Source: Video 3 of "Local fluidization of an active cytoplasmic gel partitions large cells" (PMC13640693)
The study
The authors use cycling Xenopus laevis egg extract, a cell-free cytoplasm given sperm nuclei with attached centrosomes, together with frog and medaka embryos, to study how cytoplasm is organized around division.

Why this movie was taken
To follow acidic vesicles alongside the cytoskeleton through the cell cycle. Widefield imaging. Top left, magenta: EB1-mApple, microtubule plus ends (also makes centrosomes visible). Top right, green: Lifeact-GFP, F-actin. Bottom left, cyan: LysoTracker Deep Red, acidic vesicles (lysosomes and endosomes). Bottom right: merge of EB1 and LysoTracker. The clock runs from 00:00:00 to 02:44:02, read as h:min:s; 17 frames, interval not stated. Scale bar 200 µm.

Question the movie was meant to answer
How are acidic vesicles and F-actin distributed relative to the microtubule structures over time, and does this change?

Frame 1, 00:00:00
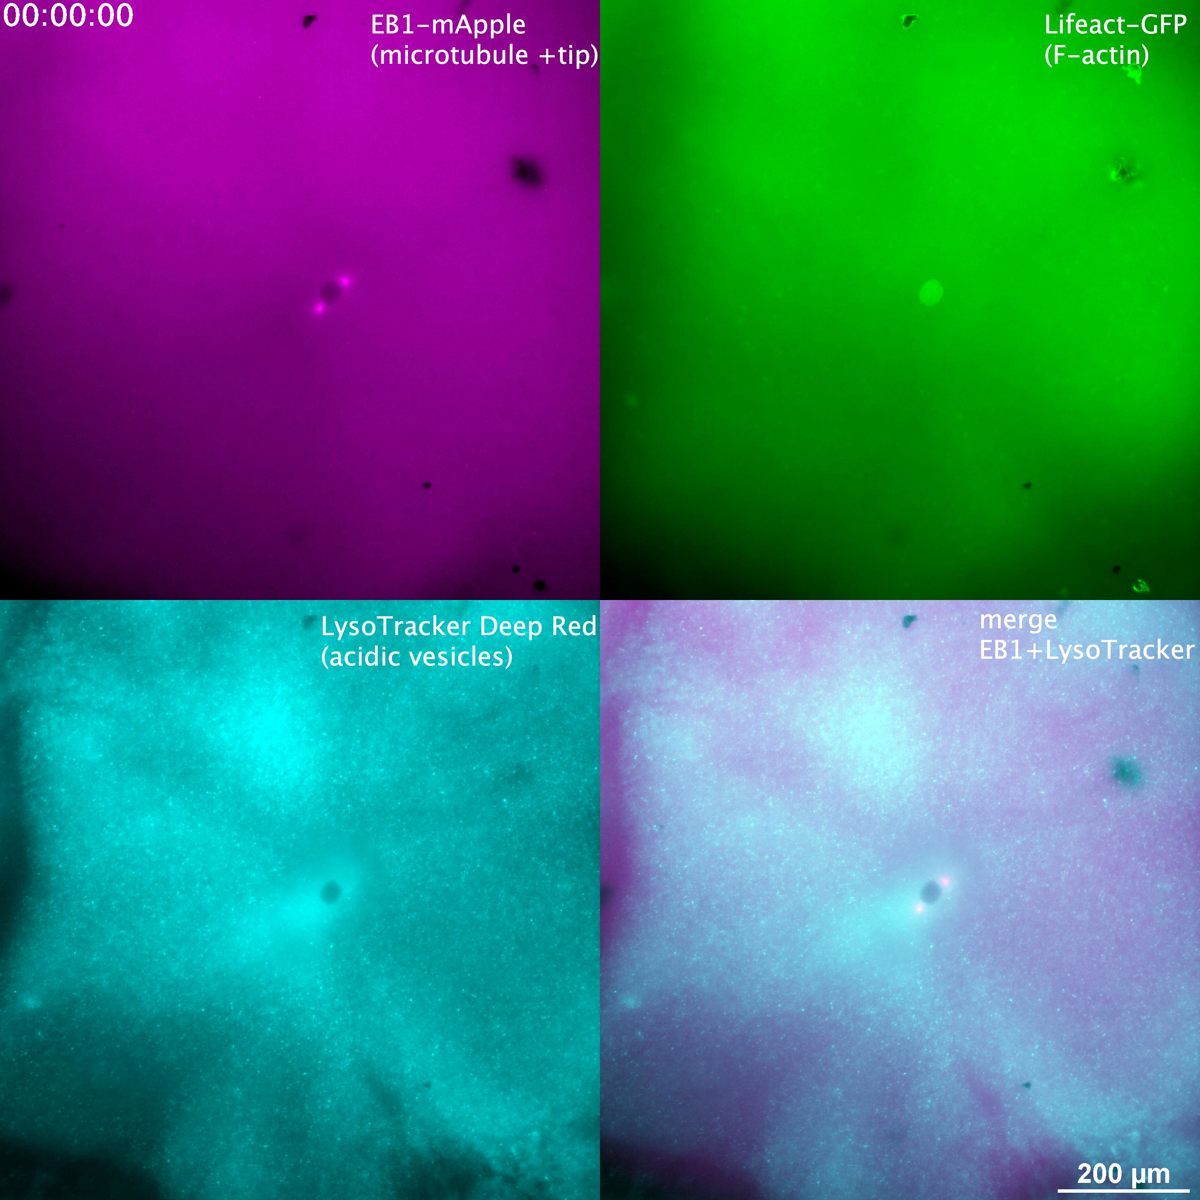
This is undiluted frog egg cytoplasm without a cell boundary, which can keep cycling between interphase and mitosis because it makes and destroys its own cyclin. The added sperm supplies DNA and centrosomes. In interphase, centrosomes grow large microtubule asters; in mitosis, Cdk1 shortens microtubules and alters motor transport. Dynein can pull membrane organelles inward along an aster, but in related extract with intact F-actin acidic organelles mostly stay evenly spread, and they accumulate at the centre when F-actin is fragmented (PMC7759381). Where the vesicles settle is therefore itself a clue to the state of actin.

At the start, one nucleus sits between two centrosomes, marked by EB1 foci about 57 µm apart, so the pair has already separated. The nucleus, roughly 30–35 µm across, excludes EB1 and LysoTracker but holds extra Lifeact-GFP. This suggests an intact envelope and interphase, probably late; the small probe likely enters through pores, so its signal need not mean nuclear filaments. Acidic vesicles are modestly enriched around the nucleus and centrosomes, perhaps through inward transport, but they also fill the surrounding cytoplasm and form a dense cloud about 250 µm away with no EB1 focus. Lifeact shows no resolved actin network outside the nucleus, which does not settle whether latrunculin is present.

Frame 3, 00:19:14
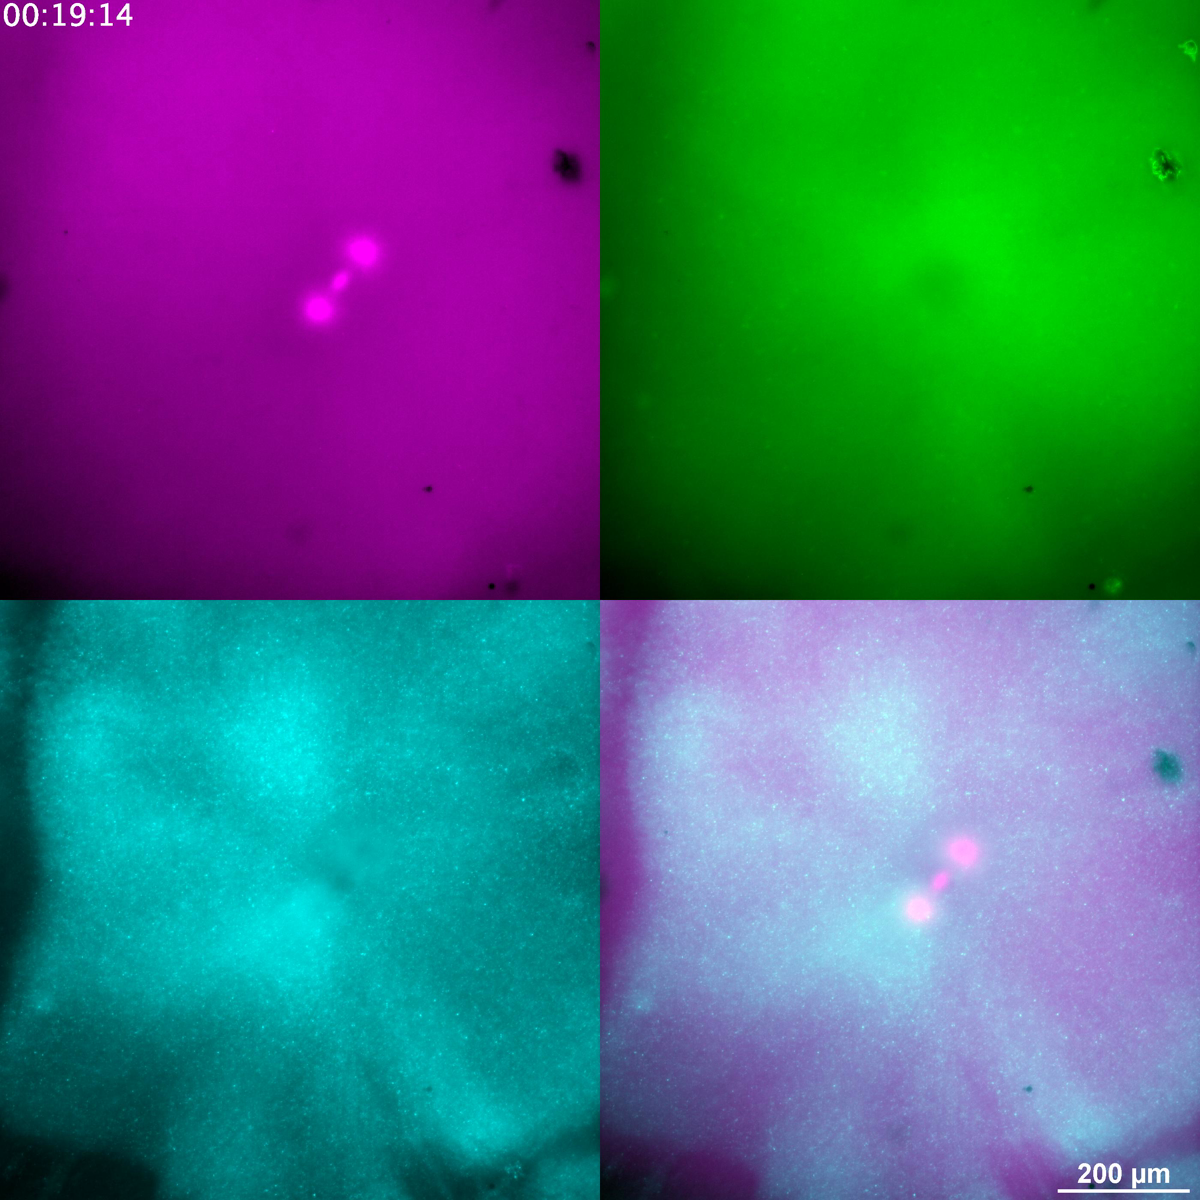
The cytoplasm has entered mitosis and has probably already reached anaphase, which supports the earlier reading of late interphase. At 00:09:40 the nucleus still kept EB1 out and Lifeact-GFP in. By 00:19:14 both differences are gone, so the envelope broke down between these times, and a short EB1 body sits where the nucleus was. The centrosomes moved apart from about 57 to 80 to 110 µm and now lie well beyond that body, each at the heart of a swollen, bright EB1 mass. A metaphase spindle would normally reach its poles; a shortened central body between detached, enlarging asters looks more like anaphase, when falling Cdk1 activity lets asters start to grow. The stage remains an inference, because chromosomes are not labelled.

Acidic vesicles did not gather as these asters strengthened. Their perinuclear halo faded, leaving a vesicle-poor zone around the spindle and one centrosome, while a patch persists beside the other. Mitotic loss of dynein-driven transport, or displacement by dense microtubules and other membranes, could explain this. Diffuse Lifeact is also slightly reduced around the spindle, but no filaments are resolved, so the actin state remains open.

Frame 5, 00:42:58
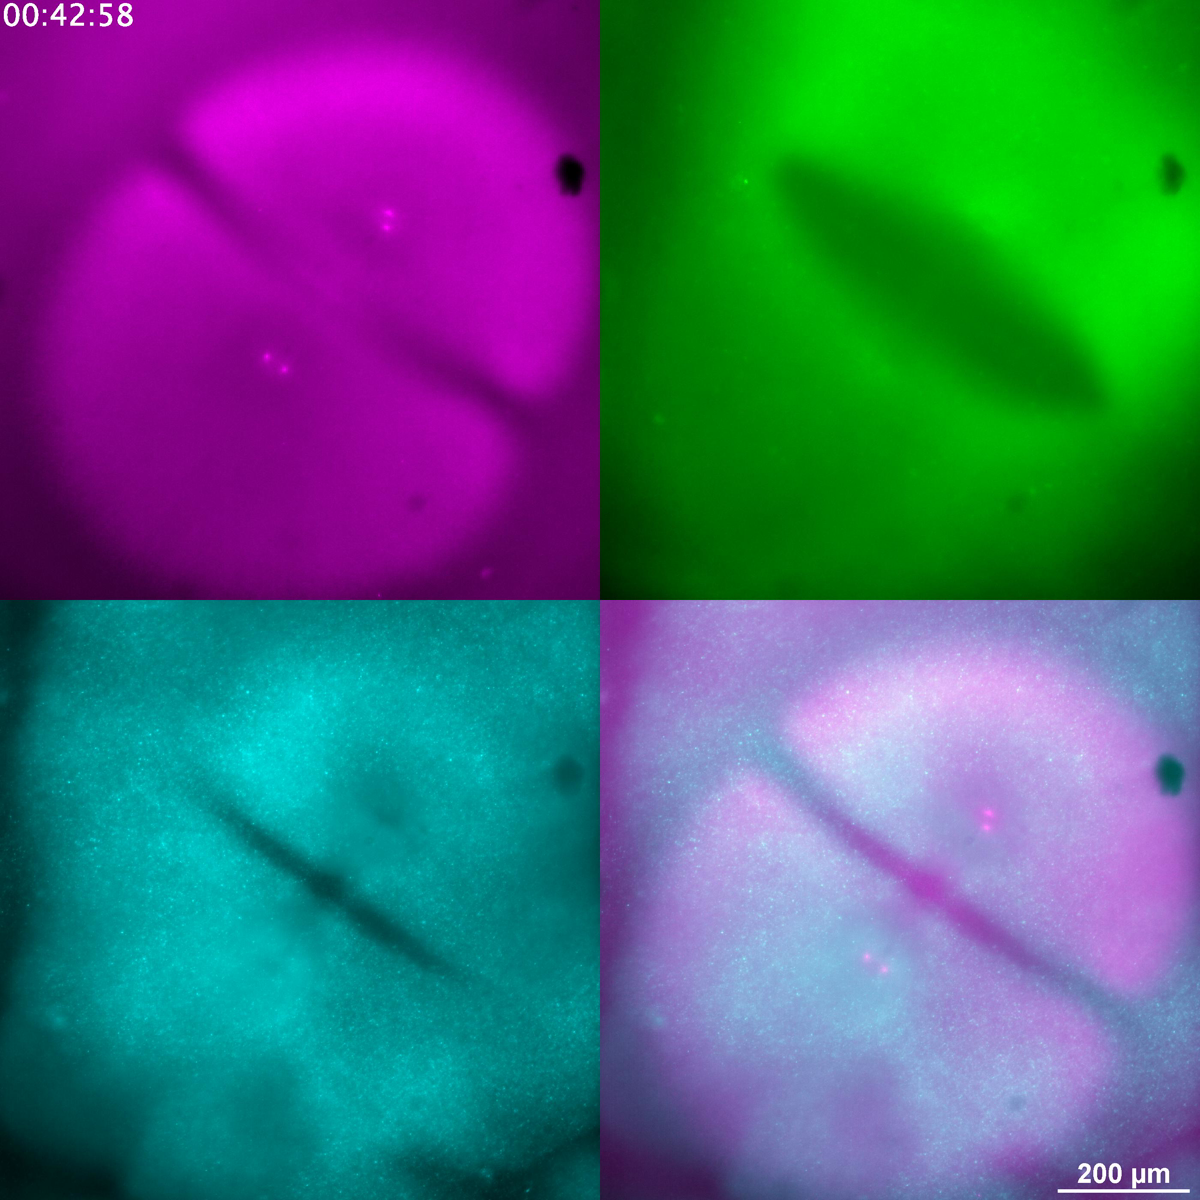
The cytoplasm has left mitosis and built two interphase asters, which now divide it as they would before cleavage. By 00:33:26 the spindle had given way to paired asters about 100–140 µm in radius; now one reaches roughly 270–300 µm and the lower-left one 350–370 µm, with EB1 brightest near their advancing edges. Each centre holds two EB1 foci, so its centrosomes have separated for the next cycle, while the pairs have moved from 110 to about 275 µm apart.

The EB1-poor seam fits an antiparallel zone that suppresses plus-end growth; it is clear toward the aster rims but has already filled in directly between the centrosome pairs. Lifeact has cleared along this midplane in a lens that widened from roughly 60 to 150 µm. In other extracts the chromosomal passenger complex, which carries Aurora B, disassembles actin locally where asters meet, and dynein and actomyosin both help move the asters apart (PMC7759381). This sharp gap favours intact actin over latrunculin.

Acidic vesicles also left the midplane, but in a cleft only about 40 µm wide, so many remain within the actin-poor lens. They probably move with the asters. They still do not accumulate at the centrosomes, which again fits restraint by intact F-actin (PMC7759381).

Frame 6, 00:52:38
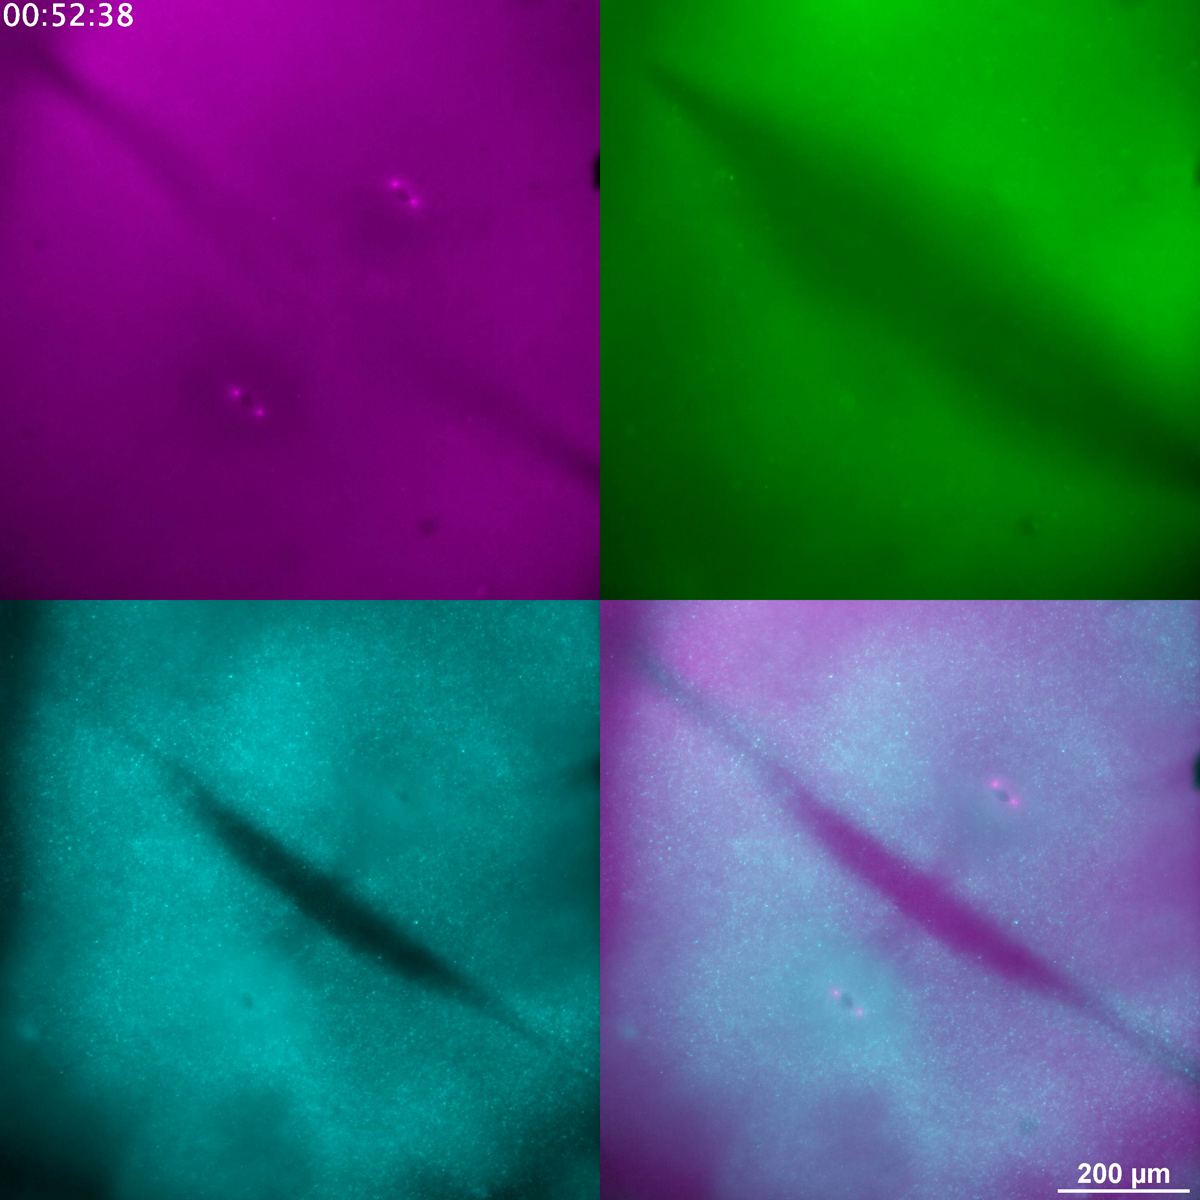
Both daughter nuclei are now visible, and the next cycle's geometry is being set. A roughly 20 µm body excluding EB1 and LysoTracker sits between each pair of centrosomes, indicating re-formed envelopes. Within pairs, centrosomes have spread to about 40–50 µm along axes nearly parallel to the midplane, matching the right-angle alternation of early frog cleavages.

The pairs separated from about 275 to 395 µm, some 6 µm/min each. In related extract, dynein and actomyosin contribute about equally to this kind of movement (PMC7759381), so both are candidates here. The aster edges have left view, consistent with continued growth. EB1 is dimmer and more even, perhaps because plus ends have spread out or EB1 has been depleted; bleaching could contribute.

The actin-poor zone lengthened beyond the field and broadened modestly with softer edges, while the vesicle cleft grew from about 40 to 65–75 µm. Vesicles are therefore still parting, probably with the asters or contracting cytoplasm, but their cleft remains narrower than actin's. They spread broadly through both asters, without tight gathering at centrosomes.

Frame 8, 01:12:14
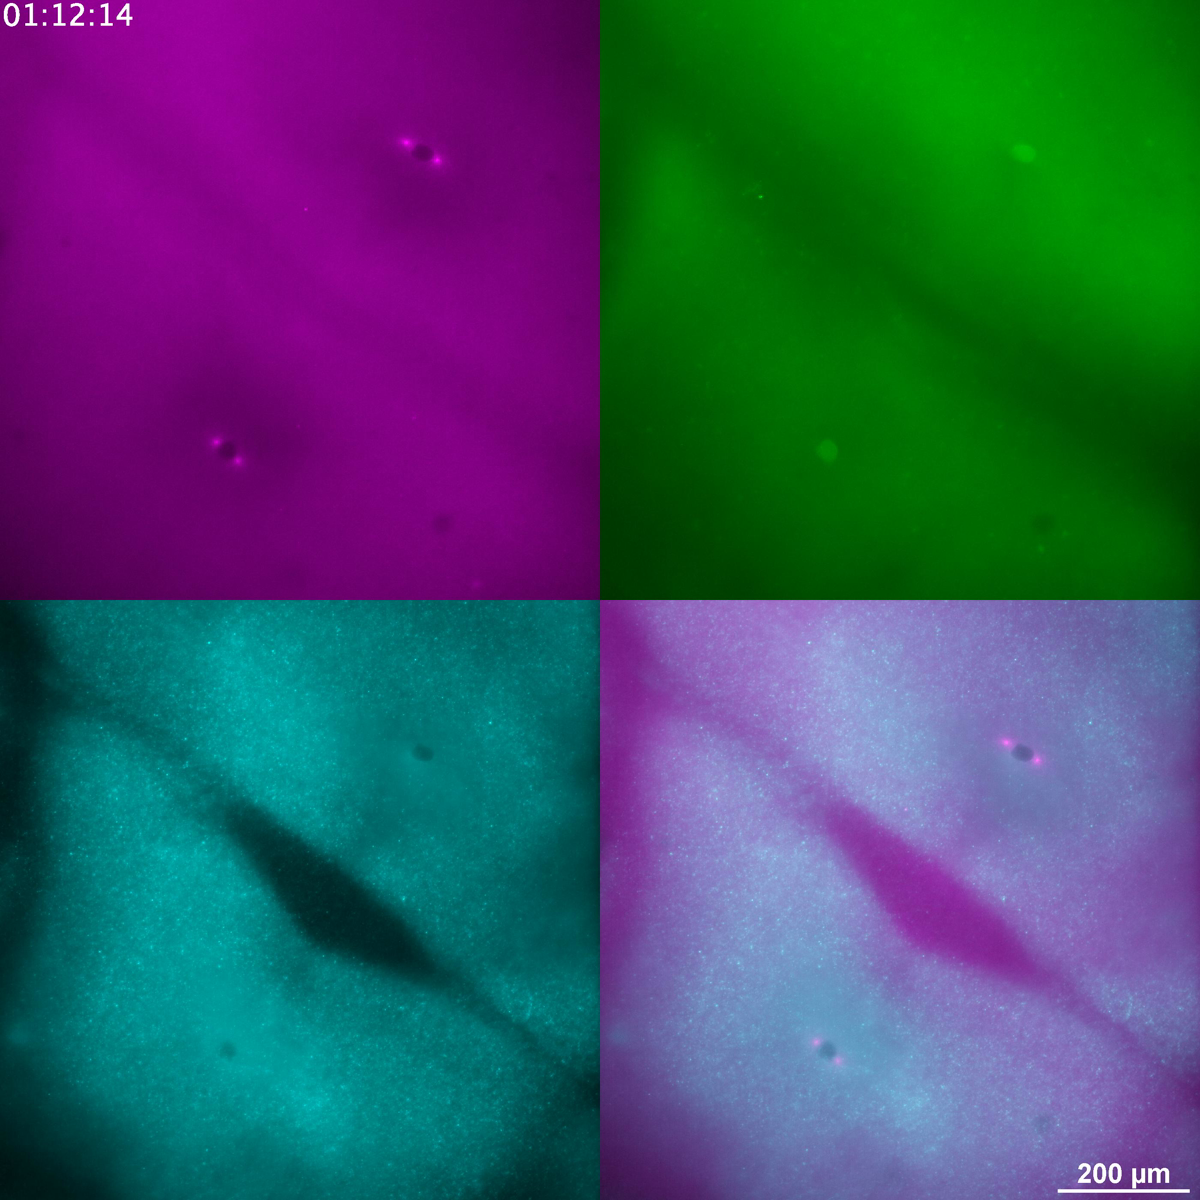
The cytoplasm is still in interphase, and its daughter nuclei are now working. They have grown to about 30 µm and hold extra Lifeact-GFP, which was barely detectable at 00:52:38, so their envelopes probably once again support import and retention. The centrosome pairs have moved from 395 to about 485 and then 540 µm apart, slowing from roughly 4.5 to 3 µm/min each, perhaps as the forces moving them balance out.

At the midplane the networks now change in opposite directions. The vesicle cleft widened to about 100–120 µm at its bulge, mostly on one side, with sharp edges. Meanwhile the actin-poor zone kept most of its depth but narrowed between the nuclei, from roughly 150 to 100 µm, so here actin's gap is no longer wider than the vesicles'. The EB1-poor seam has faded to a dip of only a few percent, but it still traces the midplane. The cleft is therefore cytoplasm lacking acidic organelles, not an empty hole. Microtubules may be growing in and actin reassembling from the sides as midplane inhibition fades, while vesicles stay held within their asters. However, widefield haze and soluble probe also fill such gaps. Vesicles still show no tight centrosomal gathering.

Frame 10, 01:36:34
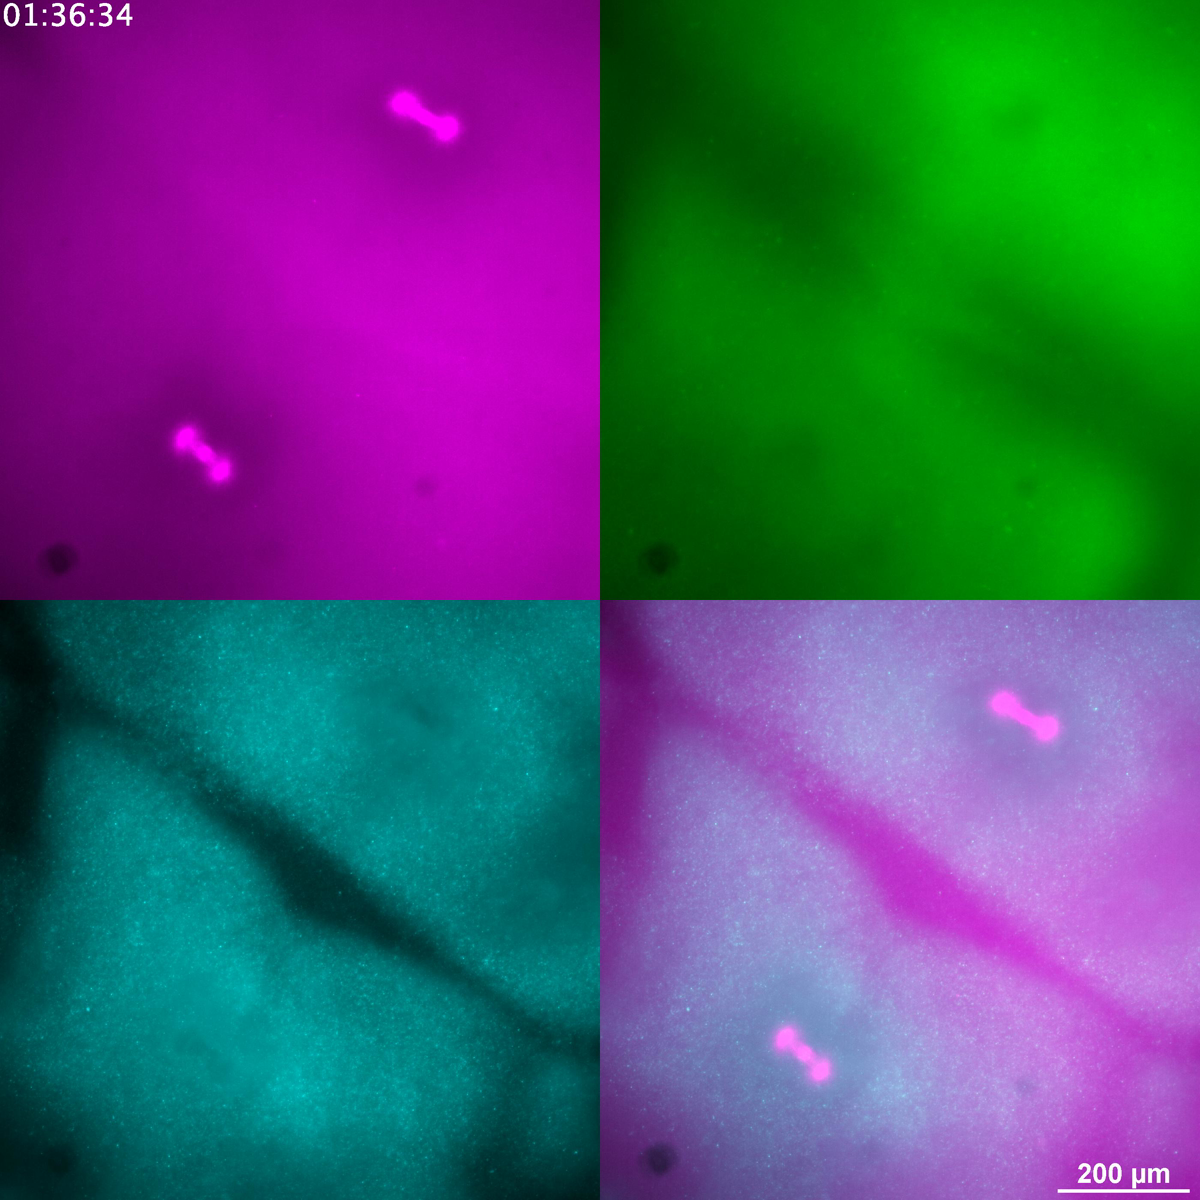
Both daughter units have entered the second mitosis, in step at this time resolution. At 01:21:44 their nuclei still retained Lifeact-GFP and excluded EB1; now both differences are gone and EB1 marks two spindles with strong polar foci, about 75 µm between poles. Their axes kept the interphase centrosome alignment, almost parallel to the old midplane. The units separated from 540 to about 585 and 615 µm, slowing to roughly 2 and then 1 µm/min each, consistent with loss of long astral microtubules. The brighter, smoother EB1 background probably includes protein released from them, although Lifeact brightens too, so release may not be the whole explanation.

Acidic vesicles still do not gather at spindle poles; faint vesicle-poor zones surround the spindles. Their midplane cleft had widened a little further by 01:21:44, and it has now narrowed slightly and blurred at its edges. It persists, so partitioning outlasts the interphase asters and is probably only slowly erased by mixing or relaxation. Lifeact now bridges the cleft's centre, leaving two dim patches along the midplane. Actin probe and vesicles therefore no longer share one boundary, although filaments remain unresolved.

